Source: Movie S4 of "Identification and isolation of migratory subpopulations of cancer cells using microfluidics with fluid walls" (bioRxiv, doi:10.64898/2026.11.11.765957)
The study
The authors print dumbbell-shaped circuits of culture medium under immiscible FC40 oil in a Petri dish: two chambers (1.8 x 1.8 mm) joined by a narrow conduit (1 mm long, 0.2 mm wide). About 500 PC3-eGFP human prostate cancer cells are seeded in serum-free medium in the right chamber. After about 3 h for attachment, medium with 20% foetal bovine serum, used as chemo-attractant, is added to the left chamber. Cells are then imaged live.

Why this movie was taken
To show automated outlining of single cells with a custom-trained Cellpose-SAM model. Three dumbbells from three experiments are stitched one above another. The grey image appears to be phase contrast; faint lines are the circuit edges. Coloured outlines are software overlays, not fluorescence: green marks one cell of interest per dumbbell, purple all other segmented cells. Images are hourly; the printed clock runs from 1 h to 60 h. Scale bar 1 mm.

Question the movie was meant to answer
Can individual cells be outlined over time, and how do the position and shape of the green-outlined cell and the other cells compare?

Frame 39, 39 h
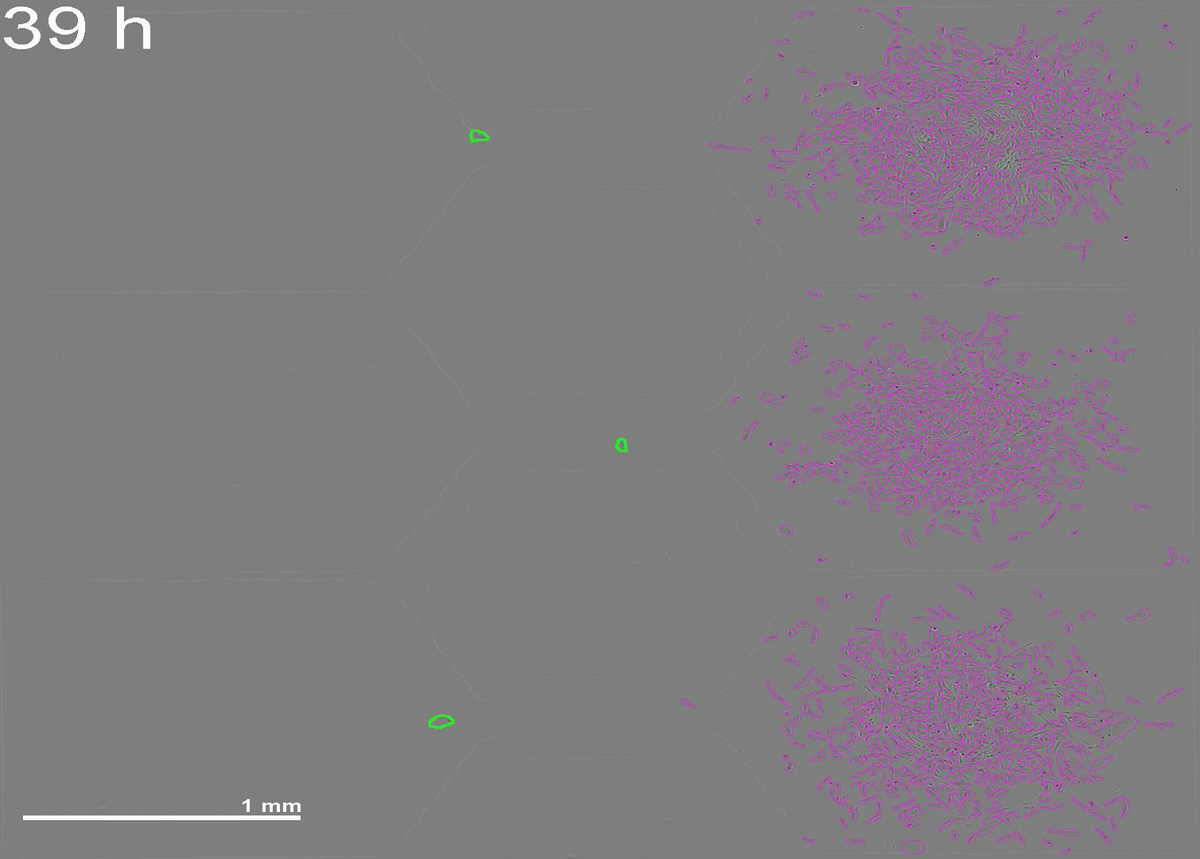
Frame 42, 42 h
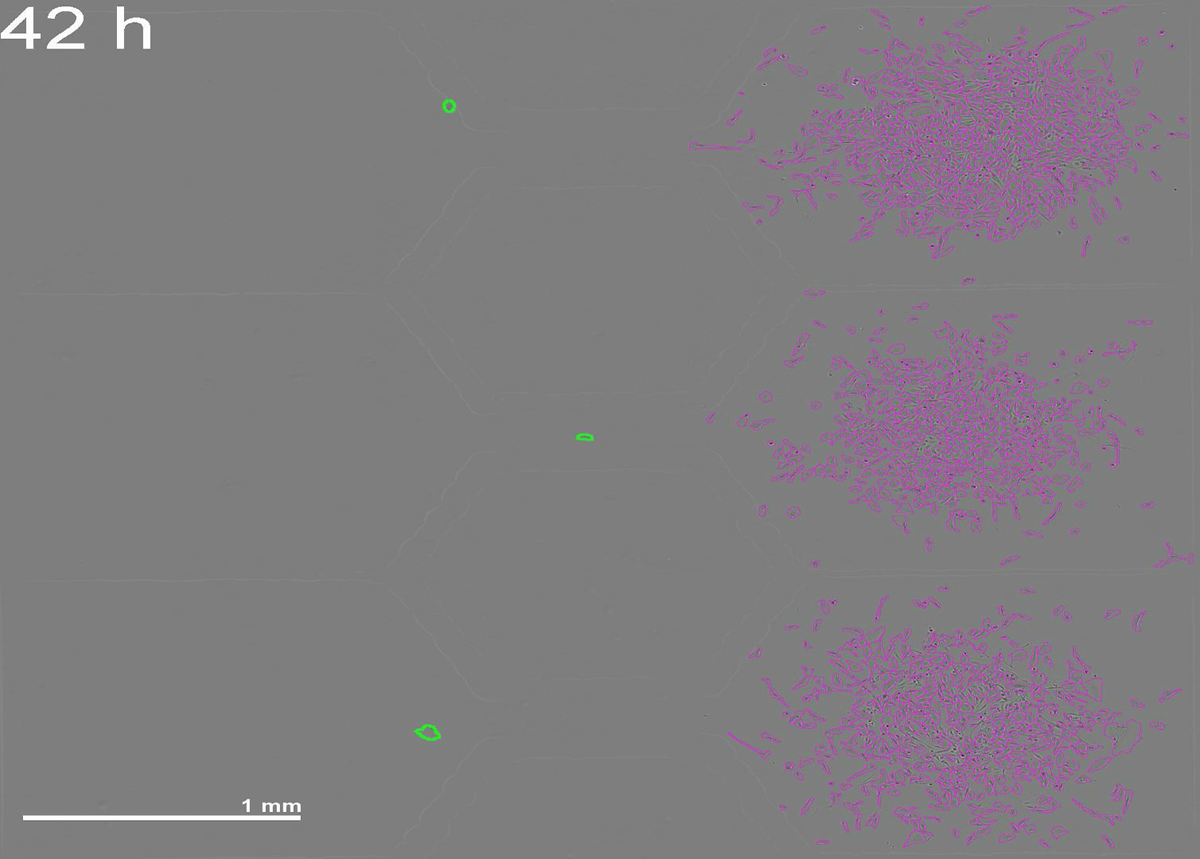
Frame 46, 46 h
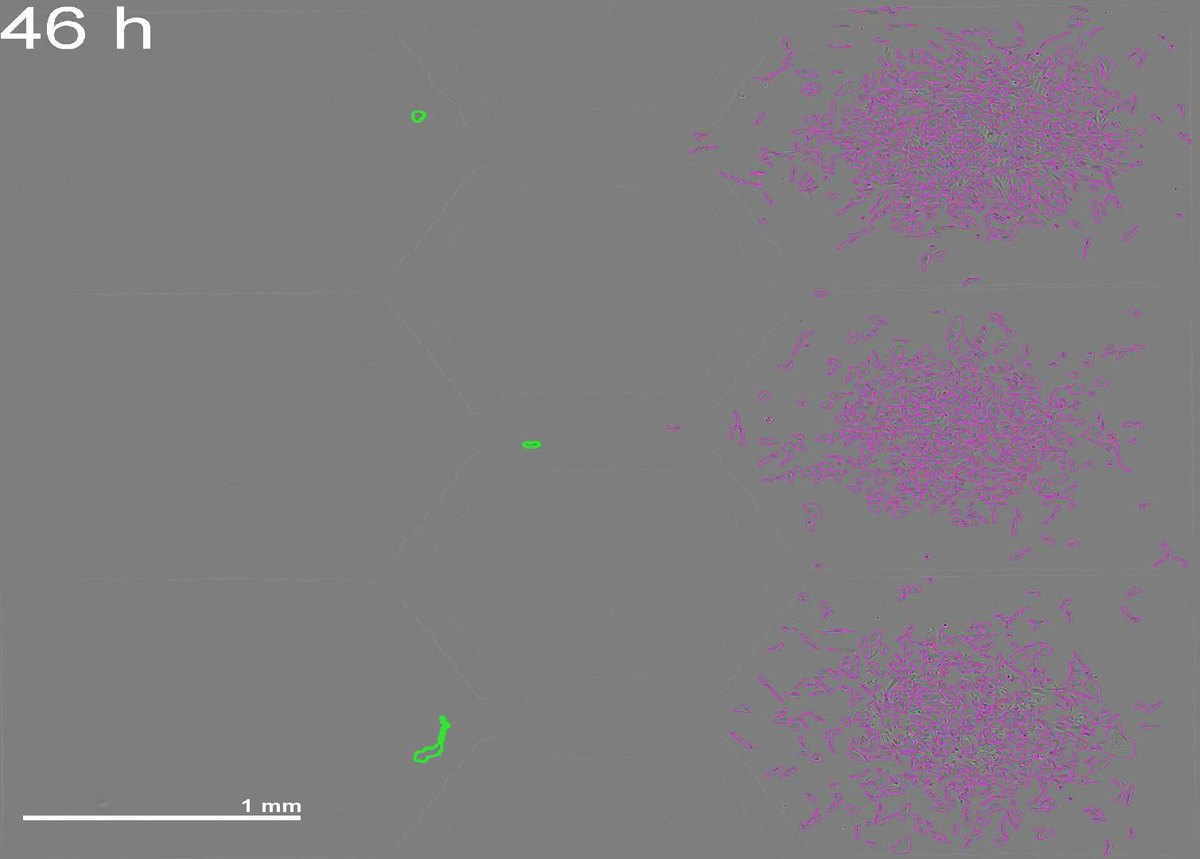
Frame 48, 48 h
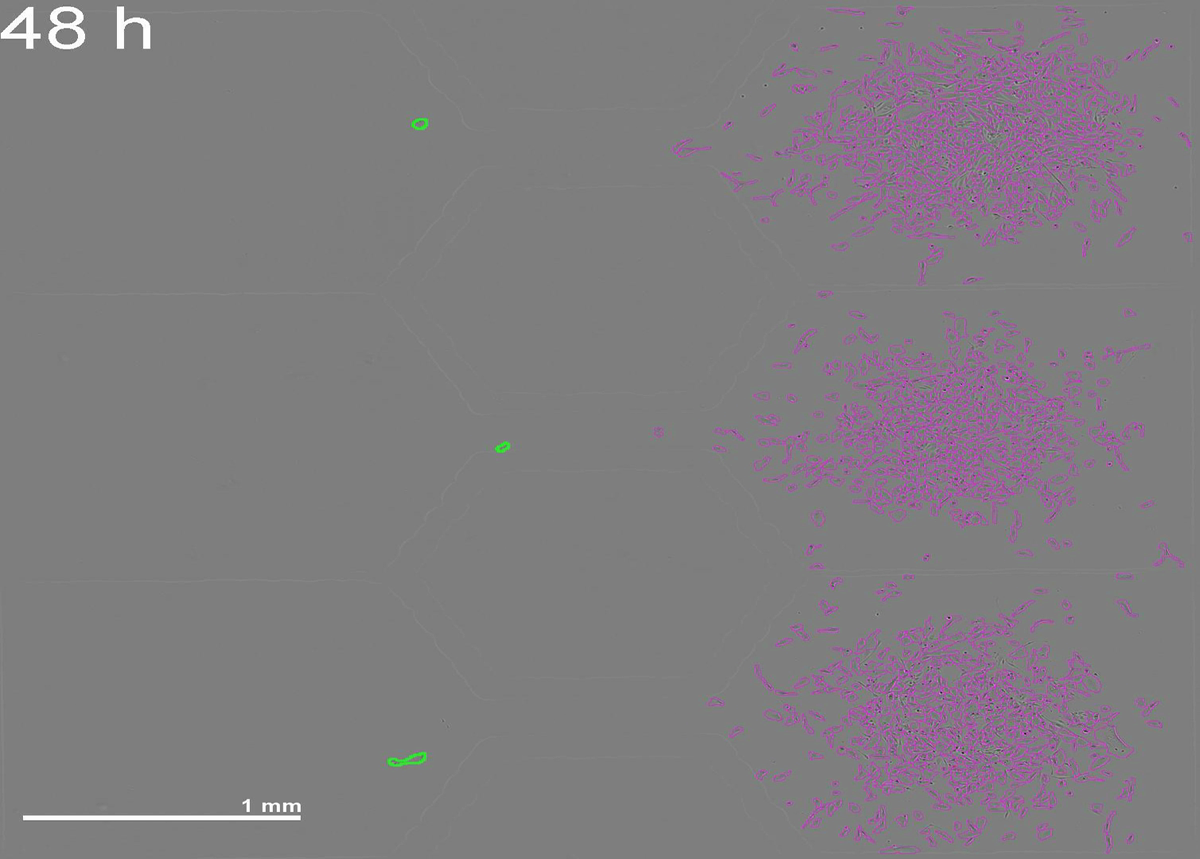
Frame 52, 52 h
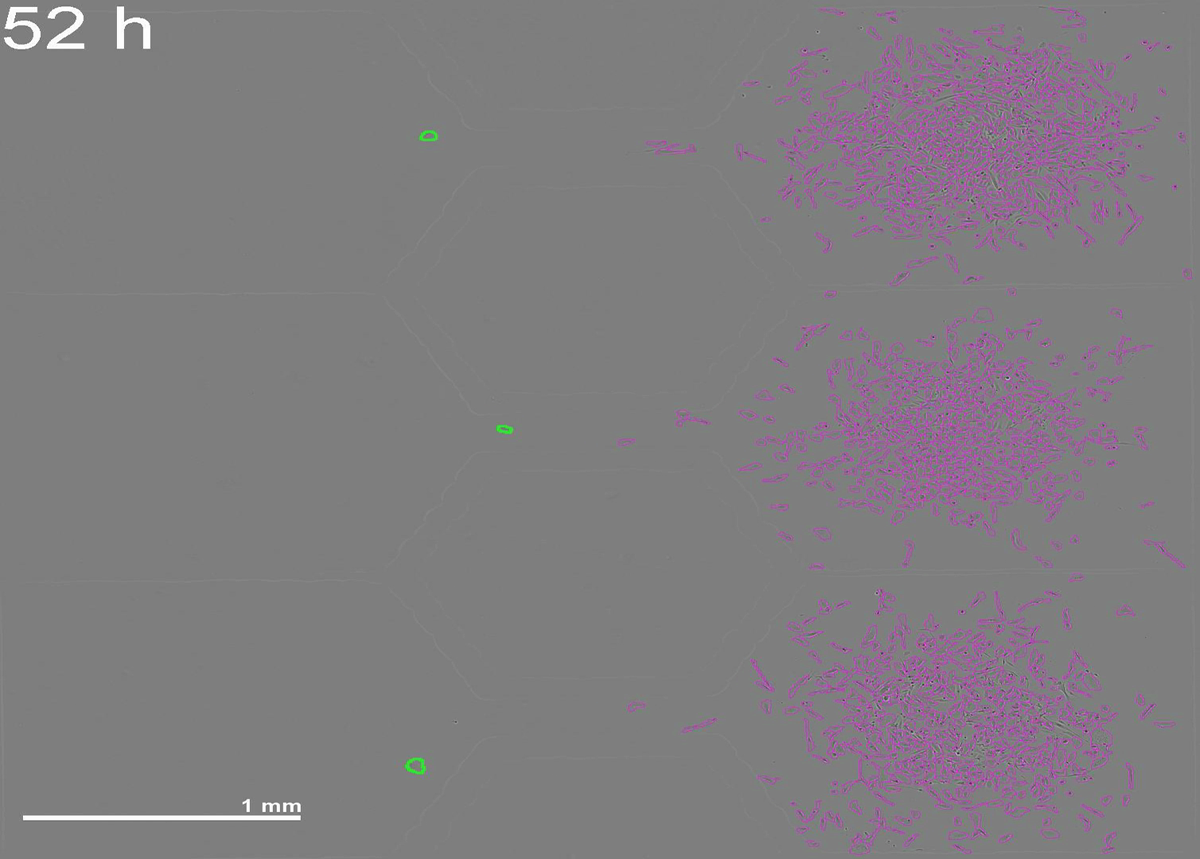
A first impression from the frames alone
Three cells from separate experiments lose serumward progress at nearly the same axial place, the serum-side mouth. Seen: the leader passes its mouth by 39 h, then slips, turns and makes almost no net axial gain from 48 to 60 h. The former wanderer reaches its funnel by about 40 h, then drifts crosswise and back. The small cell reverses when it reaches its mouth at 50 h and hovers there for hours. All three end close to one axial line and none goes deep into the serum chamber. They arrive about 10 h apart, so the stop seems tied to place more than to clock time, and the cells stay motile. Inference: the gradient flattens where the conduit widens, receptors saturate near the source, or axial confinement is lost. The last would mean the conduit, as much as serum, kept the cells directed.

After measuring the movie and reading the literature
Most crossing cells stall just past the channel
In seven of eight liquid-walled circuits, a prostate cancer cell that had crawled steadily through a narrow channel towards serum lost most of its forward progress within about half a millimetre of leaving it; the eighth cell was still advancing when filming ended, and the cause is untested.

Most of the PC3 cells shown crossing the conduit lose their forward progress inside the serum-side funnel, but not all of them, and why cannot be settled here. No released movie has serum in both chambers or in neither, so the necessary control is missing.

In S4 the stall holds in two of three cells. Bottom and top pass the mouth at 37 and 39 h and make no net gain from 48 to 60 h on 0.50 and 0.72 mm of path. The small middle cell turns back at 50 h, then advances again and is moving at about 0.04 mm/h in the last frame. The shared end line is in its case a passing position.

The other movies add five distinct dumbbells. From 5 h past the mouth, axial velocity is below the same cell's conduit value in seven of eight, near zero in six. The exceptions are the S4 middle cell, which is faster, and the S6 slow cell, which is slowed but still advancing. Arrivals range from 25 to 50 h, and a joint fit assigns the drop mainly to place, with a small clock term. A sham mouth in mid-conduit shows no drop. The loss is graded: cells keep 0.046 mm/h for the first 0.15 mm, then 0.013, then 0.003. Path speed falls too, in seven of eight, and two cells nearly stop, so they do not all stay motile.

Two cautions limit the cause. Every cell was displayed because it crossed, and simulated unbiased walkers that happen to cross also stop advancing. They fit the faster conduit transit, the slowing and the narrow depth range less well, but the parameters were hand-set and the depth comparison omits the cell that did not stall. Second, gradient, side walls and fluid depth all change at the same place. The authors state that gradients exist only in the conduit, estimate it at 1.3 um high, and show labelled albumin in the serum chamber. Loss of several cues on exit, exaggerated by selection, is the best account, at about 55%.

The paper draws these tracks (Fig 6B, Movie S5) but pools conduit and chamber in its rose plot and mean velocity, and I found no comment on the stop; Figures 1, 2 and S7 were not viewed. The nearest opened paper, PMC9185686, ties directed motion to the steep zone of a gradient in fluid-walled circuits, so this is a new case of a known kind. Its practical use is modest: whole-track averages mix two regimes. The S4 scale bar also disagrees with the other movies by about 1.35-fold.

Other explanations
1. Selection alone, about 25%. Cells were shown because they crossed, so conduit motion is forward by construction. Simulated unbiased walkers that cross at 20-50 h also drop, e.g. 0.041 to 0.009-0.012 mm/h at persistence 2 h. For: much of the axial drop needs no gradient; some serum-free controls also cross (Fig 4Ci). Against: simulated conduit velocity is 0.034-0.051 vs 0.065 observed; depth at 15 h is more spread (SD 0.19-0.33 vs 0.08 mm); it does not produce slowing. Weakness: parameters hand-set, and the observed 15 h depths cover 7 cells, leaving out S4 middle, the one that did not stall.

2. Continued serum bias with slowing in rich medium, about 10%. Simulated depth 0.43 +/- 0.09 mm at 15 h is near the observed 0.36 +/- 0.08, and S6 slow behaves this way; but simulated drift stays at 0.027 mm/h at 10-15 h vs 0.009 observed.

3. Receptor saturation near the source: a version of the gradient account, untested; not given a separate probability.

4. Capillary ratchet (the fluid interface resists re-entry into the thin conduit), about 5%. For: 7 of 8 never re-entered. Against: 1 of 8 re-entered by 0.14 mm, and simulated walkers rarely re-enter either (0-0.32).

5. Clock time or medium ageing as main cause, under 5%: at 36-48 h conduit cells make 0.06 mm/h and cells past the mouth 0.017-0.035. A small clock term remains.

6. Tracking, drift or scale artefact, under 3%: same result from GFP and outlines; sham mouth flat.

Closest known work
Nearest, opened: PMC9185686 (passages read). Macrophages in fluid-walled circuits accumulate along the centre line of a C5a gradient, pointing up-gradient most where it is steepest. Same: directed motion tied to the steep zone, same platform. Differs: flow-made gradient across a conduit, no exit, another cell type.
- PMC12264731 (opened, passages): macrophages become directional on entering confinement without an added cue. Same: confinement can give direction. Differs: entry, agarose, macrophages.
- PMC5507070 (opened, passages): neutrophil recruitment to reservoirs reached through narrow channels plateaus after 1.5 h despite persisting gradients. Same: arrest at the source end. Differs: population plateau over hours, temporal cause.
- PMC3112217 (abstract only): cancer cells pass or turn round on entering tight spaces. Differs: entering, not leaving.
- PMC11189932 (abstract only): stable gradients in fluid-walled conduits; abstract opening mentions no cell stall.
Left as new: only the measured position of the loss in PC3 cells leaving a fluid-walled conduit (7 of 8). Six searches found no report of it; that is a limited search.

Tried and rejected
- Stall in all three S4 cells: rejected, 2 of 3.
- Loss in 8 of 8: narrowed to 7 of 8, since S4 middle is faster from 5 h past the mouth.
- Clock-time stall as main cause: rejected; a small clock term remains.
- 'Cells stay motile' as a rule: rejected for 2 of 8.
- Sharp loss at the mouth line: rejected; the first 0.15 mm is nearly unaffected.
- Treating S1, S2, S3 and S6 as independent: rejected; 8 unique dumbbells.
- Pure selection: not rejected for the velocity drop, disfavoured for depth spread and slowing.
- S4 scale bar: not used, inconsistent with the other movies.
- Some S4 centroids in a check were corrupted by stray greenish pixels; replaced by largest-component tracks.
- Tracks from S1, S2, S3 and S6 start at 20 h or later, so S6 fast is measured over only part of its conduit passage.

